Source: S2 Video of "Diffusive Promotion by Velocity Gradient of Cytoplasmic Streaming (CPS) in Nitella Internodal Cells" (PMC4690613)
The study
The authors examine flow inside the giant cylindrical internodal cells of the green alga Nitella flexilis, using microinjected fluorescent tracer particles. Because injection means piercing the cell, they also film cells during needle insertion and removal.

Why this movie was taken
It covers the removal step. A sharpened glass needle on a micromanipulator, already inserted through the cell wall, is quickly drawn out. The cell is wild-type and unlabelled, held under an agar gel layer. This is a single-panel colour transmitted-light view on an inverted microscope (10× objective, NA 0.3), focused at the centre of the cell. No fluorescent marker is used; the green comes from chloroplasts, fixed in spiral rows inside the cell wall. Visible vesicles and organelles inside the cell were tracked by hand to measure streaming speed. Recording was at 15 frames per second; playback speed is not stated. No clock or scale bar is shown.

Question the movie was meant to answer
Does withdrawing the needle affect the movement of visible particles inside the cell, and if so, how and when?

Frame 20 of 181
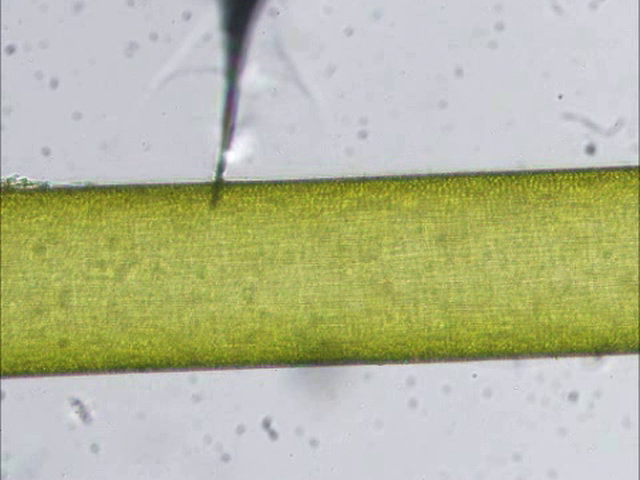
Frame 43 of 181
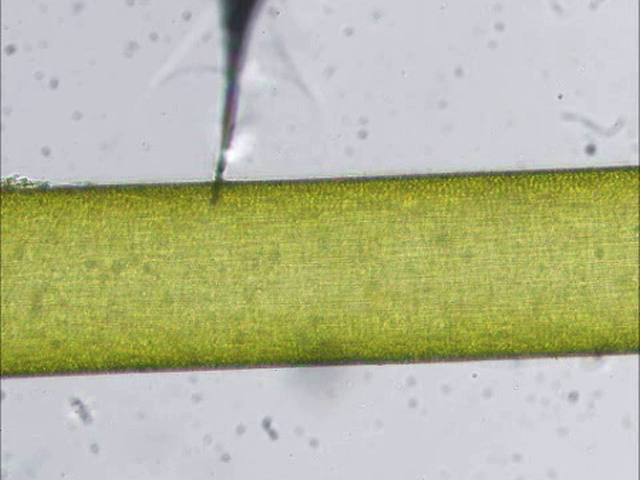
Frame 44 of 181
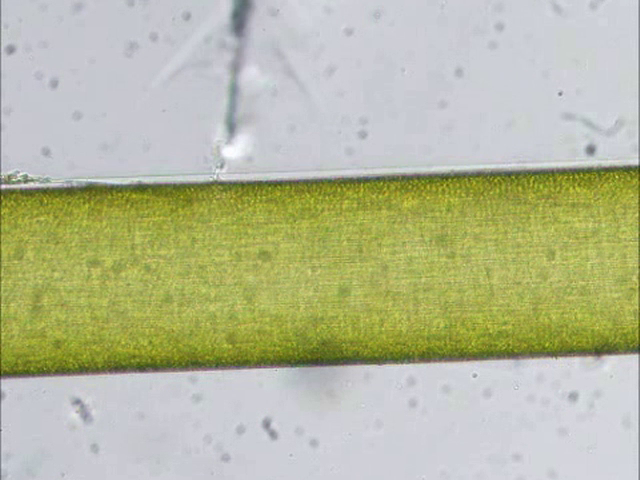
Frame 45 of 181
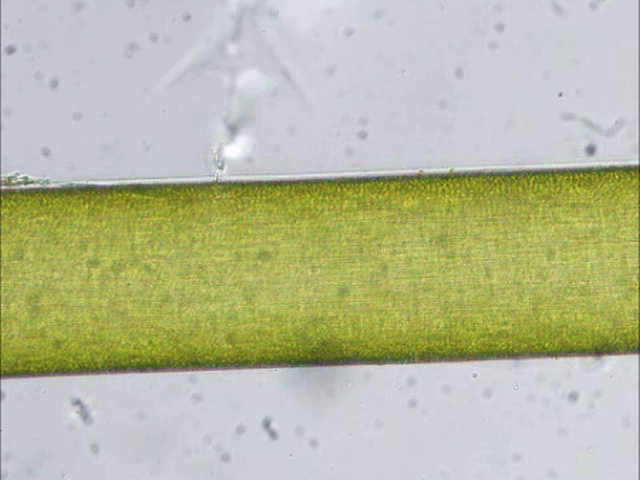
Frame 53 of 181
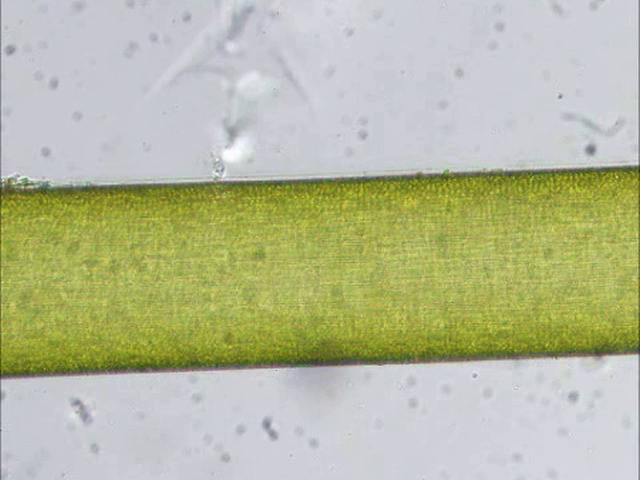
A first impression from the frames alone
One-frame, one-sided lurch toward the wound that grows with distance from it. Seen: in the single step in which the glass leaves, mid-cell bodies beyond the needle jump toward the puncture by about 5% of the cell's diameter near it, 14% one diameter away and 25% two diameters away. Bodies on the other side shift by 1% or less, features near the punctured flank hardly jump, and nothing springs back. Established: a pressurised cylinder venting through a new hole should draw contents from both sides, with the largest movement near the hole and less toward the far end. The observed gradient is the reverse. Because sap is incompressible, neighbouring bodies cannot crowd together unless they lie at different depths or fluid at other depths moves differently. Inference: a brief turgor release is still likely, but the pattern needs something more, such as differences in body depth, a nearby cell end or node on one side, partial blockage of the core near the wound, or a focus or tilt change that shows different bodies.

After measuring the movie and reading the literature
Pulling out the needle jerks one side's contents
In the one needle withdrawal filmed, contents on one side of a giant algal cell jumped up to about 45 micrometres toward the puncture within a single video frame while the other side stayed almost still; a brief pressure leak is the likeliest but untested cause.

A Nitella internode is a pressurised tube: streaming cytoplasm around a large sap-filled vacuole. The first reader saw bodies on one side jump toward the hole as the needle left, apparently further the farther away they were.

What could not be tested comes first. Only one withdrawal was filmed, depth and pressure were not measured, and neither cell end is in view. The cause is therefore inference.

The jump itself is seen. Right-hand tracks break between frames 43 and 44 while left-hand tracks run through. Of 21 hand-picked bodies on the right, 15 match best at 7 to 59 px toward the wound; the other 6 match badly or lock onto fixed texture. On the left, 0 of 10 move more than 4.1 px. The same correlation at two other times, and at needle insertion in S1, finds no jump. Chloroplasts and background hold to 0.2 px, and the frame cadence shows no cut. The largest clear jump is about 44 micrometres in one frame.

The gradient is not secure. With the reader's identification of the body nearest the wound, jump and distance correlate at 0.86 beyond the wound; with an equally possible pairing, at 0.28; with three slow bodies added to the reader's pairing, at 0.43. A bright-flecked group less than one diameter away seems to move as far as the most distant bodies, but its match is ambiguous.

Depth may explain part of the scatter. Beyond x=340, slow or reversed bodies, perhaps nearer the core, jump further (rho 0.86, n=7). That was found after the fact, is confounded with distance, leaves out slow bodies with small or unclear jumps, and is not seen in the blind matching, which showed no relation to distance either.

A brief turgor leak remains the likeliest cause. Flank chloroplasts and the lower edge shift inward by tenths of a pixel and mostly recover, and a gap between wall and gel opens and closes. Against this, the upper outer edge reads outward at most sites, possibly disturbed by that gap, so narrowing is unproven, and the still left side needs a short arm or blockage that is not visible. In a long cell such a leak would not show a steep fall with distance across this view, so the missing fall is no paradox.

The paper reports and plots only the slow-down. The nearest opened parallel is wound bleeding in a fungus. This is a new instance of a known kind of event in one cell.

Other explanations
1. True convergence (jump grows with distance at fixed depth), about 8%. For: windowed peaks -25/-30 near, -52/-54 far, and rho 0.86 with the reader's match. Against: about -41 and -50 px for two bodies nearer the wound (ambiguous matches); whole-section convergence would need about 10% local swelling, and edge changes are under 1 px. Needed test, known depths, cannot be run here.
2. Misidentified bodies and no lurch, <3%. Against: simultaneous break of right tracks, unbroken left tracks, clean shams. Misidentification of single bodies remains likely.
3. Dropped frames or a cut, <3%. Against: left bodies drifting up to 1.2 px/frame do not jump; cadence intact.
4. Focus or tilt change, about 5%. Against: sub-pixel chloroplast and background shifts. For: some bodies look darker and crisper after frame 44.
5. Drag or elastic recoil from the glass, about 12%. Against: expected largest beside the needle, and insertion gives no reverse jump. A one-sided strand is not excluded.
6. Calcium- or action-potential-driven contraction, <3%. Against: complete within one frame with no spring-back; the streaming stop takes about 1.3 s.

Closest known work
Nearest opened: PMC5656841 (passages): laser wounding of a fungal cell gives cytoplasmic bleeding, a pressure drop and rapid pore plugging. Same: wound-driven outflow and quick sealing. Different: tiny fungal cells; no displacement map in the passages read. PMC5640205 (passages): glass-needle perforation and withdrawal in Chara; same manipulation, but external pH is measured. PMC4958633 (passages): characean review; cut cells perfused under a pressure gradient, no puncture jump in the passages read. PMC4690613 (source, opened): same movie, slow-down only. What is left as new: a single-frame, one-sided jump at withdrawal but not insertion, in one Nitella cell. Searches in checks found no report of it; closed and older Nitella literature could not be searched.

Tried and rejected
Matching every dark spot locked onto static chloroplast texture. Blind one-to-one assignment gave no relation of jump to distance (rho -0.12, n=19) or to velocity (rho -0.30, p 0.21), against both readings; it contains clear mismatches (+75, -78 px) and 14-22% jumps >5 px in shams, so I give it little weight. Upper edge in a check used a window that missed the edge; repeated in a check, where the outer edge reads outward and x=40 (debris) fails. A strip in a check lay deeper in the cell than intended. Velocity-stacked correlation fixes displacement but hardly resolves velocity. The puncture-patch test in a check lacked an independent reference. The velocity and distance correlations use hand-picked matches.

